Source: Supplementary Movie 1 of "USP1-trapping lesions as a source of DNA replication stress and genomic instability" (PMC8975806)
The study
The authors use human cells carrying different versions of the deubiquitinase USP1 (normal, catalytically inactive, or unable to cut itself) to ask how USP1 behaves at sites of DNA replication and how this affects replication.

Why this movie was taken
It is an example of raw data for super-resolution localization of newly made DNA. HCT116 cells lacking their own USP1 and given HaloTag-USP1 were pulse-labelled with the nucleotide analog EdU (10-15 min), extracted to remove soluble proteins, and fixed. EdU in nascent DNA was tagged with the dye AF647, shown here in grey in a single panel. The cell is fixed; the dye molecules switch on and off (blink), and their positions are later computed from many frames. Supplementary Movie 2 shows HaloTag-USP1 (JF549) in the same cell. Which USP1 version this cell carries is not stated. Recording was at 30 ms per frame; 500 frames are shown of the 2000 usually taken. Scale bar 2000 nm (2 µm). No clock is printed.

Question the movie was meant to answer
Where in the cell does the EdU signal appear, and how does it vary from frame to frame?

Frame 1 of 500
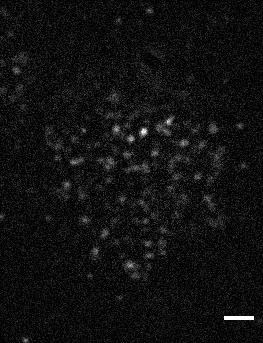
This HCT116 nucleus was caught copying its DNA: during the 10-15 min pulse, its replication forks built EdU into the new strands. In other human cells, one replication focus seen by ordinary light microscopy holds about five sites that super-resolution separates, most of them single replicons [PMC4829660]. PCNA, the sliding clamp that holds the polymerases on DNA, carries ubiquitin marks that USP1 removes. The study asks how USP1 sits and acts at these sites; here AF647 reports only the nascent DNA, not USP1 itself, and extraction and fixation have locked it in place. Nothing can now replicate, so any change from frame to frame should be dye photophysics.

In this first 30 ms, the labelled DNA appears as about a hundred separate spots scattered through a roughly 12 µm wide area, which fits one nucleus in S phase, though no DNA stain or envelope marks its edge. Spots throughout the interior, with no obvious rim or few large clumps, hint at early to mid S phase, but one frame samples only the dyes that happen to be on. The brightest spots may be several emitting dyes close together or one strong emitter, so brightness does not yet measure how much DNA was made. Sparse spots outside are probably a neighbouring nucleus at one side and stray dye elsewhere.

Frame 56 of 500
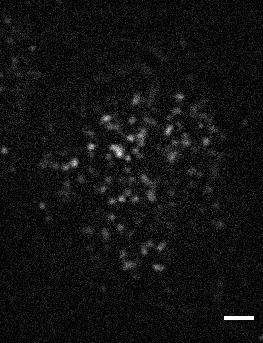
The nascent DNA is staying where the fixed forks left it, while the AF647 dyes attached to it switch on and off. Over about 1.65 s, most bright spots are replaced by others within the same nuclear territory, and the brightest sites turn over between samples about 0.3 s apart. No spot can be followed along a path, which favours blinking over movement. A site at the nuclear flank is lit, goes dark and lights again more than once at nearly the same place. That could be one dye returning or, probably, several EdU-linked dyes taking turns within one patch of newly copied DNA.

The accumulated positions therefore say more about replication than any one frame: the interior keeps filling in, consistent with forks spread throughout the nucleus, though S-phase stage remains uncertain. Signal also keeps reappearing in the neighbouring patch, supporting a second labelled nucleus there. The number of active spots shows no clear decline, so bleaching is not yet obvious.

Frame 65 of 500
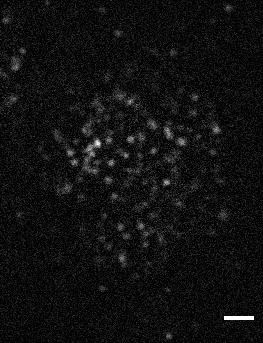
The newly made DNA stays fixed; over this 0.27 s its AF647 dyes hand the signal from one replicated patch to another. Two sites in the interior dominate for about 90 ms, then fade in turn: one is nearly gone 60 ms later, the other about 30 ms after that. A group of sites between the centre and one flank then becomes the brightest, while the narrower end of the nucleus flares briefly. One patch at that flank stays lit at almost the same place throughout, strong, then dim, then stronger again, as expected if several EdU-linked dyes there take turns emitting, though one long-lived dye is possible.

In that group, the brightest point ends about 0.4 µm from an earlier one, but the steady patch does not shift with it. This favours neighbouring dyes switching over drift or moving DNA. The momentary brightness therefore ranks dyes, not forks. The overall territory is unchanged and bleaching is still not evident.

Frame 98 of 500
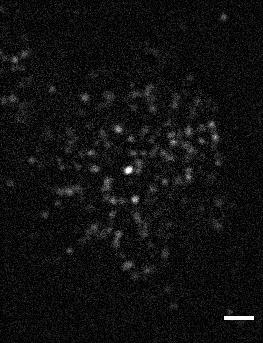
The fixed nucleus keeps reporting the same replicated sites, and over about 1 s some light up repeatedly. A central patch of nascent DNA emits weakly in several samples, with a dark spell between, then becomes by far the brightest by frame 98. Another interior site flares, largely fades, and flares again about 0.66 s later within roughly 0.1 µm of its first position. This return argues against drift as well as DNA movement.

A patch on one flank is active in most samples and ends as a band over 1 µm long. Probably several EdU-linked dyes along neighbouring stretches of new DNA are emitting together there, though one frame cannot tell a single fork cluster from several. Repeat blinking also means counting localizations would overcount EdU unless returns are merged. Sites still span the interior and reach one edge, and bleaching is not evident.

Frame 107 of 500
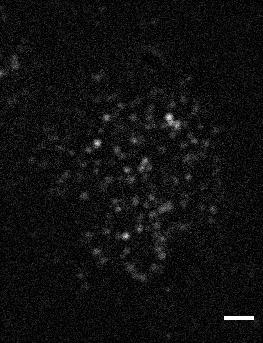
The strongest emission passes from the central nascent-DNA site to other sites within 0.27 s, as AF647 dyes switch state on fixed strands. The central site stays lit for at least 90 ms, drops sharply by frame 103, then is weak or nearly dark without shifting. A replicated patch toward one flank builds up instead, from a few dim points to a bright pair about 0.7 µm apart. An interior site opposite brightens, dims and brightens again in place, as expected from blinking. The earlier 1 µm band has nearly vanished, although its DNA must still be there.

Toward one end of the nucleus, labelled sites repeatedly trace parts of a curve around a roughly 2 µm region that stays dark. This could be a nucleolus or DNA not copied during the pulse, but no stain distinguishes them. Some sites following the edge keep mid S phase possible. At frame 103 no emitter dominates, yet strong ones soon return, so bleaching is still not evident.

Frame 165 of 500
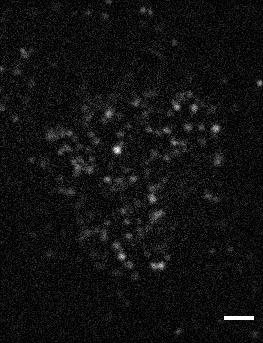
The fixed nucleus goes on sampling its nascent DNA for about 1.7 s, and the repeats now separate dense replicated sites from sporadic ones. A site toward one flank, faint at frame 107, is lit for most of the interval from about frame 109, within roughly 0.3 µm, though it goes dark for about 150 ms near frame 139. It probably holds several EdU-linked dyes taking turns, but one dye that switches back on is not excluded. An interior site behaves differently: weak at frame 107, bright at 146, nearly dark at 155 and the brightest at 165. The opposite flank also fills in repeatedly, so copied DNA reaches both sides.

The curve around the dark region returns in most samples, partly from different points along it. That makes it a real arrangement of labelled DNA. Emission inside the curve, however, now reaches about three quarters of the nuclear average; only a pocket roughly 1.3 by 0.7 µm stays nearly unlit. Much of the 2 µm gap was therefore sparse sampling, and a nucleolus remains only a possibility for the small pocket. Peak brightness sags in some samples and recovers, so lasting bleaching is still not evident.

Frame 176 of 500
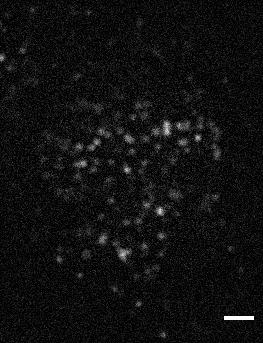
The fixed nucleus now shows nascent-DNA sites with different signal lifetimes. The brightest interior site at frame 165 collapses within 60 ms. A second flares at frame 167 and is nearly gone by 171. A central site is strongest at about frame 172 and stays lit in place through 176, at least 150 ms, as one slow dye or several overlapping ones would.

An elongated interior patch is lit in every sample but keeps changing shape, ending compact and about 0.4 µm from its starting centre. The steady central site argues against drift, so several EdU-linked dyes along new DNA are probably taking turns. Near one flank, a faint cluster at frame 174 becomes a bright band, while other sites again mark that edge.

Toward the narrower end, sites light up in and around the seemingly dark region, one fairly bright by frame 171, which weakens the nucleolus reading. Emission dips at frame 169 and recovers, so lasting bleaching is still not evident.

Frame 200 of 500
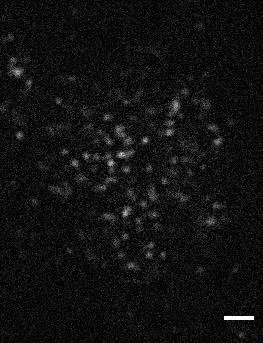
The fixed nucleus keeps its nascent DNA in place for another 0.7 s, and one central site now shows how often a single address can report. Lit from frame 176 to 180, it dims by 184, flashes for one frame at 186, is near dark again at 188, is the brightest site at 192, and remains weaker at 196 and 200, always within about 0.1 µm. A neighbouring site roughly 0.7 µm away is lit from 180 to 190, overlapping both of the first site's dark spells. Two separate labelled sites probably blink independently here, each holding one recurring AF647 dye or several close EdU-linked dyes.

Some patches, including one on a flank, look broad and faint rather than point-like. These may be DNA copied above or below the focal plane, so the earlier wide bands need not all be stretches of adjacent new DNA.

Sites still span the interior and flanks, and the neighbouring patch relights strongly. About 96 sites are active per frame here against about 102 before, a small drop that may be the first loss of usable dye, although single emitters are as bright as earlier.

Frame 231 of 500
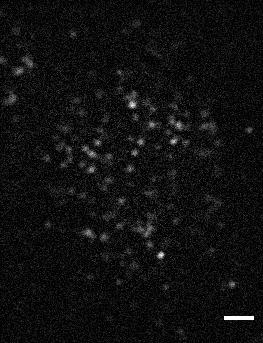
The fixed nucleus keeps its new DNA in place, and a patch toward the narrower end now shows how steadily one replicated region can report. It has signal at every sampled moment across 0.93 s, bright at frame 210, weaker at 215 and the brightest emitter at 231. Its emission is not one fixed point: it starts about 0.3 µm to one side of the main address and hops about as far to the other side at 225 and 227. Several close EdU-linked dyes taking turns is therefore the likely cause, and returns to the main address argue against drift.

An interior site behaves differently: it appears by frame 210, holds through 221 and has largely faded by 226. A neighbour roughly 0.7 µm away is bright at 231, so this is a hand-over between dyes, not moving DNA.

The neighbouring patch weakens around 221-226, then returns, consistent with a second labelled nucleus. An isolated spot outside, bright at 215, had also lit at the same place around frames 20-60, so stuck stray dye returns too and recurrence alone does not mark new DNA. Strong emitters follow a dim 205, yet active sites still average about 96 per frame, slightly below the start.

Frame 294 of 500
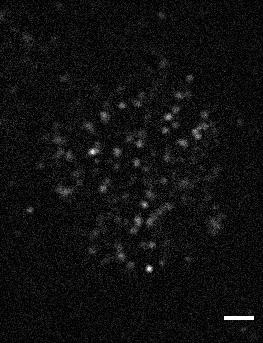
The fixed nucleus holds its nascent DNA in place for another 1.9 s, and single addresses still return after dark spells. An interior replicated site is lit through frame 252, is not clearly visible at 263, and becomes one of the two brightest at 294, all within about 0.3 µm. The steady patch toward the narrower end, faint at 252, relights at 263, 273 and 283 within roughly 0.5 µm. The bright emitter at 294 lies about 1.2 µm away, so it is a different labelled site.

Nascent DNA also traces the edge: a band nearly 2 µm long on one flank at 263, arcs on the other, and the curve at the narrower end at 241, 273 and 283. That curve could partly be labelled chromatin along the nuclear margin rather than around a nucleolus. An oblique interior streak at 294 probably reflects several dyes along neighbouring copied DNA.

The neighbouring patch is weak at 252 and 294 but active in between, more like a passing lull than its loss. This nucleus still produces strong emitters after a dim 263, while its active sites hold at about 96 per frame, a little below the first 5 s.

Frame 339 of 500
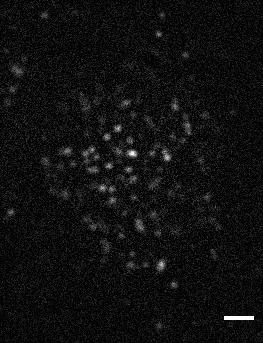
The fixed nucleus keeps its nascent DNA in place over another 1.35 s, while dye emission passes between copied sites. The bright interior site from frame 294 is still strong at 301 and 309, within about 0.2 µm, then no longer stands out at 317. By 324 the strongest emitter lies about 1.2 µm away, too far for the same site. Weaker emission returns close to the first address at 339, so its dye, or several EdU-linked dyes there, had probably gone dark rather than bleached. The brightest site at 339 also matches a weaker one at 301.

Toward the narrower end, a patch about 1 µm across has some signal in every sample, and the curve returns at 309 and 331, supporting a dense stretch of labelled DNA.

The neighbouring patch, weak at 317, flares at 331, mainly from one emitter, so its labelled DNA can still report. This nucleus also regains strong emitters after a dimmer interior at 331. Active sites now average about 94 per frame against 102 at the start, so a slow loss of usable dye seems to be under way beneath the blinking.

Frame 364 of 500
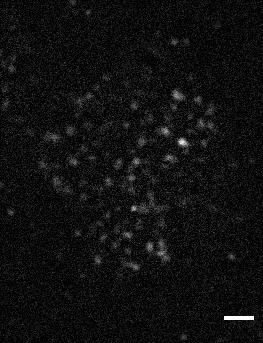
The fixed nucleus keeps its new DNA in place for another 0.75 s, while the strongest AF647 emission passes from the centre to one flank. The central site, brightest at frame 339, stays lit within about 0.1 µm through 347 and is not distinguishable at 351. A neighbour about 1 µm away is still signalling, bright at 343, 347 and again 356, so the two sites switch independently. The brightest site at 364 is not newly lit: that address emits in every frame from 345 onward, within roughly 0.2 µm, strongest from 361, probably through several EdU-linked dyes.

An isolated spot outside the nucleus relights at almost exactly the same place at 339, 356 and 364. This argues against drift, but stuck stray dye can evidently recur, so returning signal alone does not identify replicated DNA; nuclear clustering matters too.

The narrower end still reports in every sample, and a faint band about 2 µm long at 364 could be neighbouring or out-of-focus labelled DNA. Active sites stay near 94 per frame, still below the start, so the slow loss has not reversed.

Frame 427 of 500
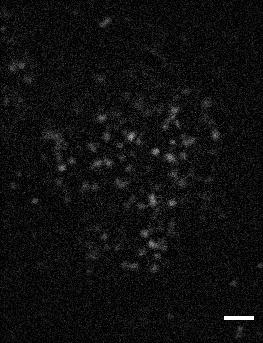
The fixed nucleus keeps its nascent DNA in place for another 1.9 s, and two copied sites outlast many brief emitters. The flank site that was brightest at frame 364 stays on without a break until 383, then turns intermittent, with dark spells near 385 and 397; by 427 only a dim emitter about 0.3 µm away remains. Several EdU-linked dyes there are the probable source. At the narrower end, one address is signalling at 375, 395, 406 and 427, and faint or dark at 385 and 417. The strongest emitter of the interval, compact and interior, peaks at 385 after building up from about 376, and goes dark by 389. It is not a one-off: the same address was brightest at 324 and returns weakly around 413 and 424, so one recurring dye or several dyes could sit there.

A chain of sites nearly 3 µm long at 385 partly relights at 427 as a branched shape. This is not a replication fork, which is far below this resolution, but probably neighbouring labelled DNA. Arcs on both flanks again suggest marginal replication. Peaks are low at 427, and active sites average about 89 per frame, the lowest so far, so the slow loss of usable dye continues.

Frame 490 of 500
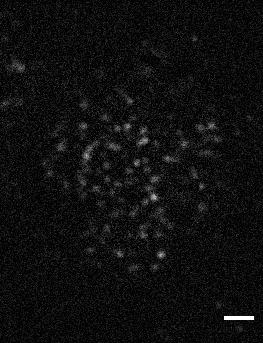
The fixed nucleus keeps its nascent DNA in place for another 1.9 s, and neighbouring copied sites still take turns reporting. A central address is bright at frames 427, 459 and 490, within about 0.3 µm, while a site roughly 0.6 µm away emits at 448 and 479, when the first is weak or dark. Such return trips again favour separate blinking dyes over drift.

At the narrower end, one address is lit in the samples from 437 through 490, dominating at 459 and weak at 469. Its DNA probably carries several EdU-linked dyes. The strongest emitter at 448 is compact, lasts about 0.2 s and does not clearly recur, as a single dye would behave. The curved band over 1 µm long at 490 was lit only in parts at 459 and 479, so it probably represents several labelled sites along neighbouring DNA.

The second nuclear patch also relights near its 427 position. After nearly 15 s, many sites still span interior and edge, but about 88 are active per frame against 102 at the start. Each is as bright as before, so dye is slowly being lost to bleaching or long dark states rather than the focus drifting; S-phase stage remains unsettled.

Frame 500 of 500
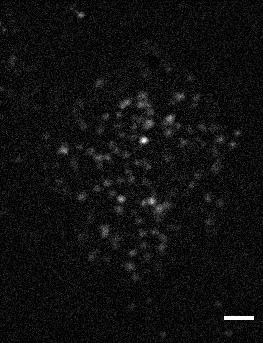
The fixed nucleus ends the movie with its nascent DNA still in place, and over this last 0.3 s two copied sites keep separate rhythms. One interior address is lit from frames 490 to 497, dim at 498 and the brightest emitter at 500, all within about 0.15 µm. Another, some 2.6 µm away, strengthens to dominate at 497 and has nearly faded by 500. The first probably carries several EdU-linked dyes, though one dye with a brief off state would look similar.

At the narrower end, a bright site darkens after 493 and one about 1.2 µm away is bright at 497 and 498. An isolated emitter outside the nucleus holds its position through 498, so drift cannot explain these hand-overs.

The second nuclear patch is weak at 500, but earlier lulls recovered. After 15 s, copied DNA still reports throughout the interior and at the flanks. Active sites average about 94 per frame in this short stretch, a partial rebound that still falls below the opening level, so the slow loss of usable dye is modest. Whether USP1 sits at these sites cannot be judged without its own signal.

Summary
This nucleus was in S phase during the EdU pulse: its replication forks built the analog into new strands, and fixation then locked the DNA in place. Over 15 s nothing replicates or visibly moves (drift under about 20 nm); AF647 dyes on the DNA switch on and off. From frame 1 (0 s), about a hundred sites are lit at a time across about 12 µm. A bright emitter typically lasts about 90 ms, and emission passes between sites, as around frames 56-65 (1.7-1.9 s) and 98-107 (2.9-3.2 s). Some addresses return after dark spells, such as the central site of frames 176-200 (5.3-6.0 s). Over nine tenths of late detections fall within about 0.13 µm of a place already lit in the first 3 s, well above the roughly 60% expected from shifted positions. A second labelled patch, probably another nucleus, fades and recovers by frame 331 (9.9 s). Sites still span interior and flanks at frame 500 (15 s), but from about frame 176 the number active per frame falls slowly, by about 13% overall (102 to 88), while each stays as bright. That is a slow loss of usable dye, not of DNA.

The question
The movie answers this clearly for the visible signal and partly for its biology. EdU signal is scattered through one nuclear territory, interior and edge, with a partial second nucleus beside it and sparse, probably stray, spots outside (frames 1, 107, 200, 364, 500). The territory stays constant while the active sites change. For example, a central address is bright at 192 and weaker at 200, and an interior site dims at 498 and dominates at 500. Blinking on fixed DNA explains this, with a slow decline on top. Brightness therefore does not measure replication. The boundary is inferred without a DNA stain, and individual forks, S-phase stage and USP1 association remain unresolved here.

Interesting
1. Labelled sites near the narrower end repeatedly curve around a region that looked about 2 µm wide and dark (frames 107, 241, 283). Over the whole movie most of it fills in to about four fifths of the nuclear average; only a pocket about 1.3 by 0.7 µm stays nearly unlit, and other such pockets exist elsewhere. It could be a small nucleolus, chromatin not copying during the pulse, or a gap inside the nuclear margin. Rings of foci around nucleoli mark mid S phase in other human cells [PMC4829660], but this arc is too incomplete to claim that. Nucleolin, lamin and DNA stains would distinguish these.

2. Some addresses report far more persistently than others: several interior ones have signal in 70-80% of frames and two at the narrower end in over 60%, against a few percent at a typical nuclear point. They may hold more newly copied DNA, perhaps neighbouring forks. But one isolated spot over 4 µm outside the nucleus is lit in about a third of frames, so stray dye, single or clumped, can also recur often. Confidence is moderate. Calibrating AF647 blinking, merging repeats and co-imaging PCNA would test it.

3. Sites occupy both interior and edge, including flank arcs (frames 263, 427), and no rim stands out: detections are about as dense 0.5-1 µm inside the edge as in the centre. Such an even scatter would suit early S phase, which is marked by uniformly distributed foci in other human cells [PMC4829660], but a mixed pattern or focal-plane overlap could look the same. Confidence is low. Three-dimensional imaging with DNA content and lamin staining, and a second nucleotide pulse, would help.

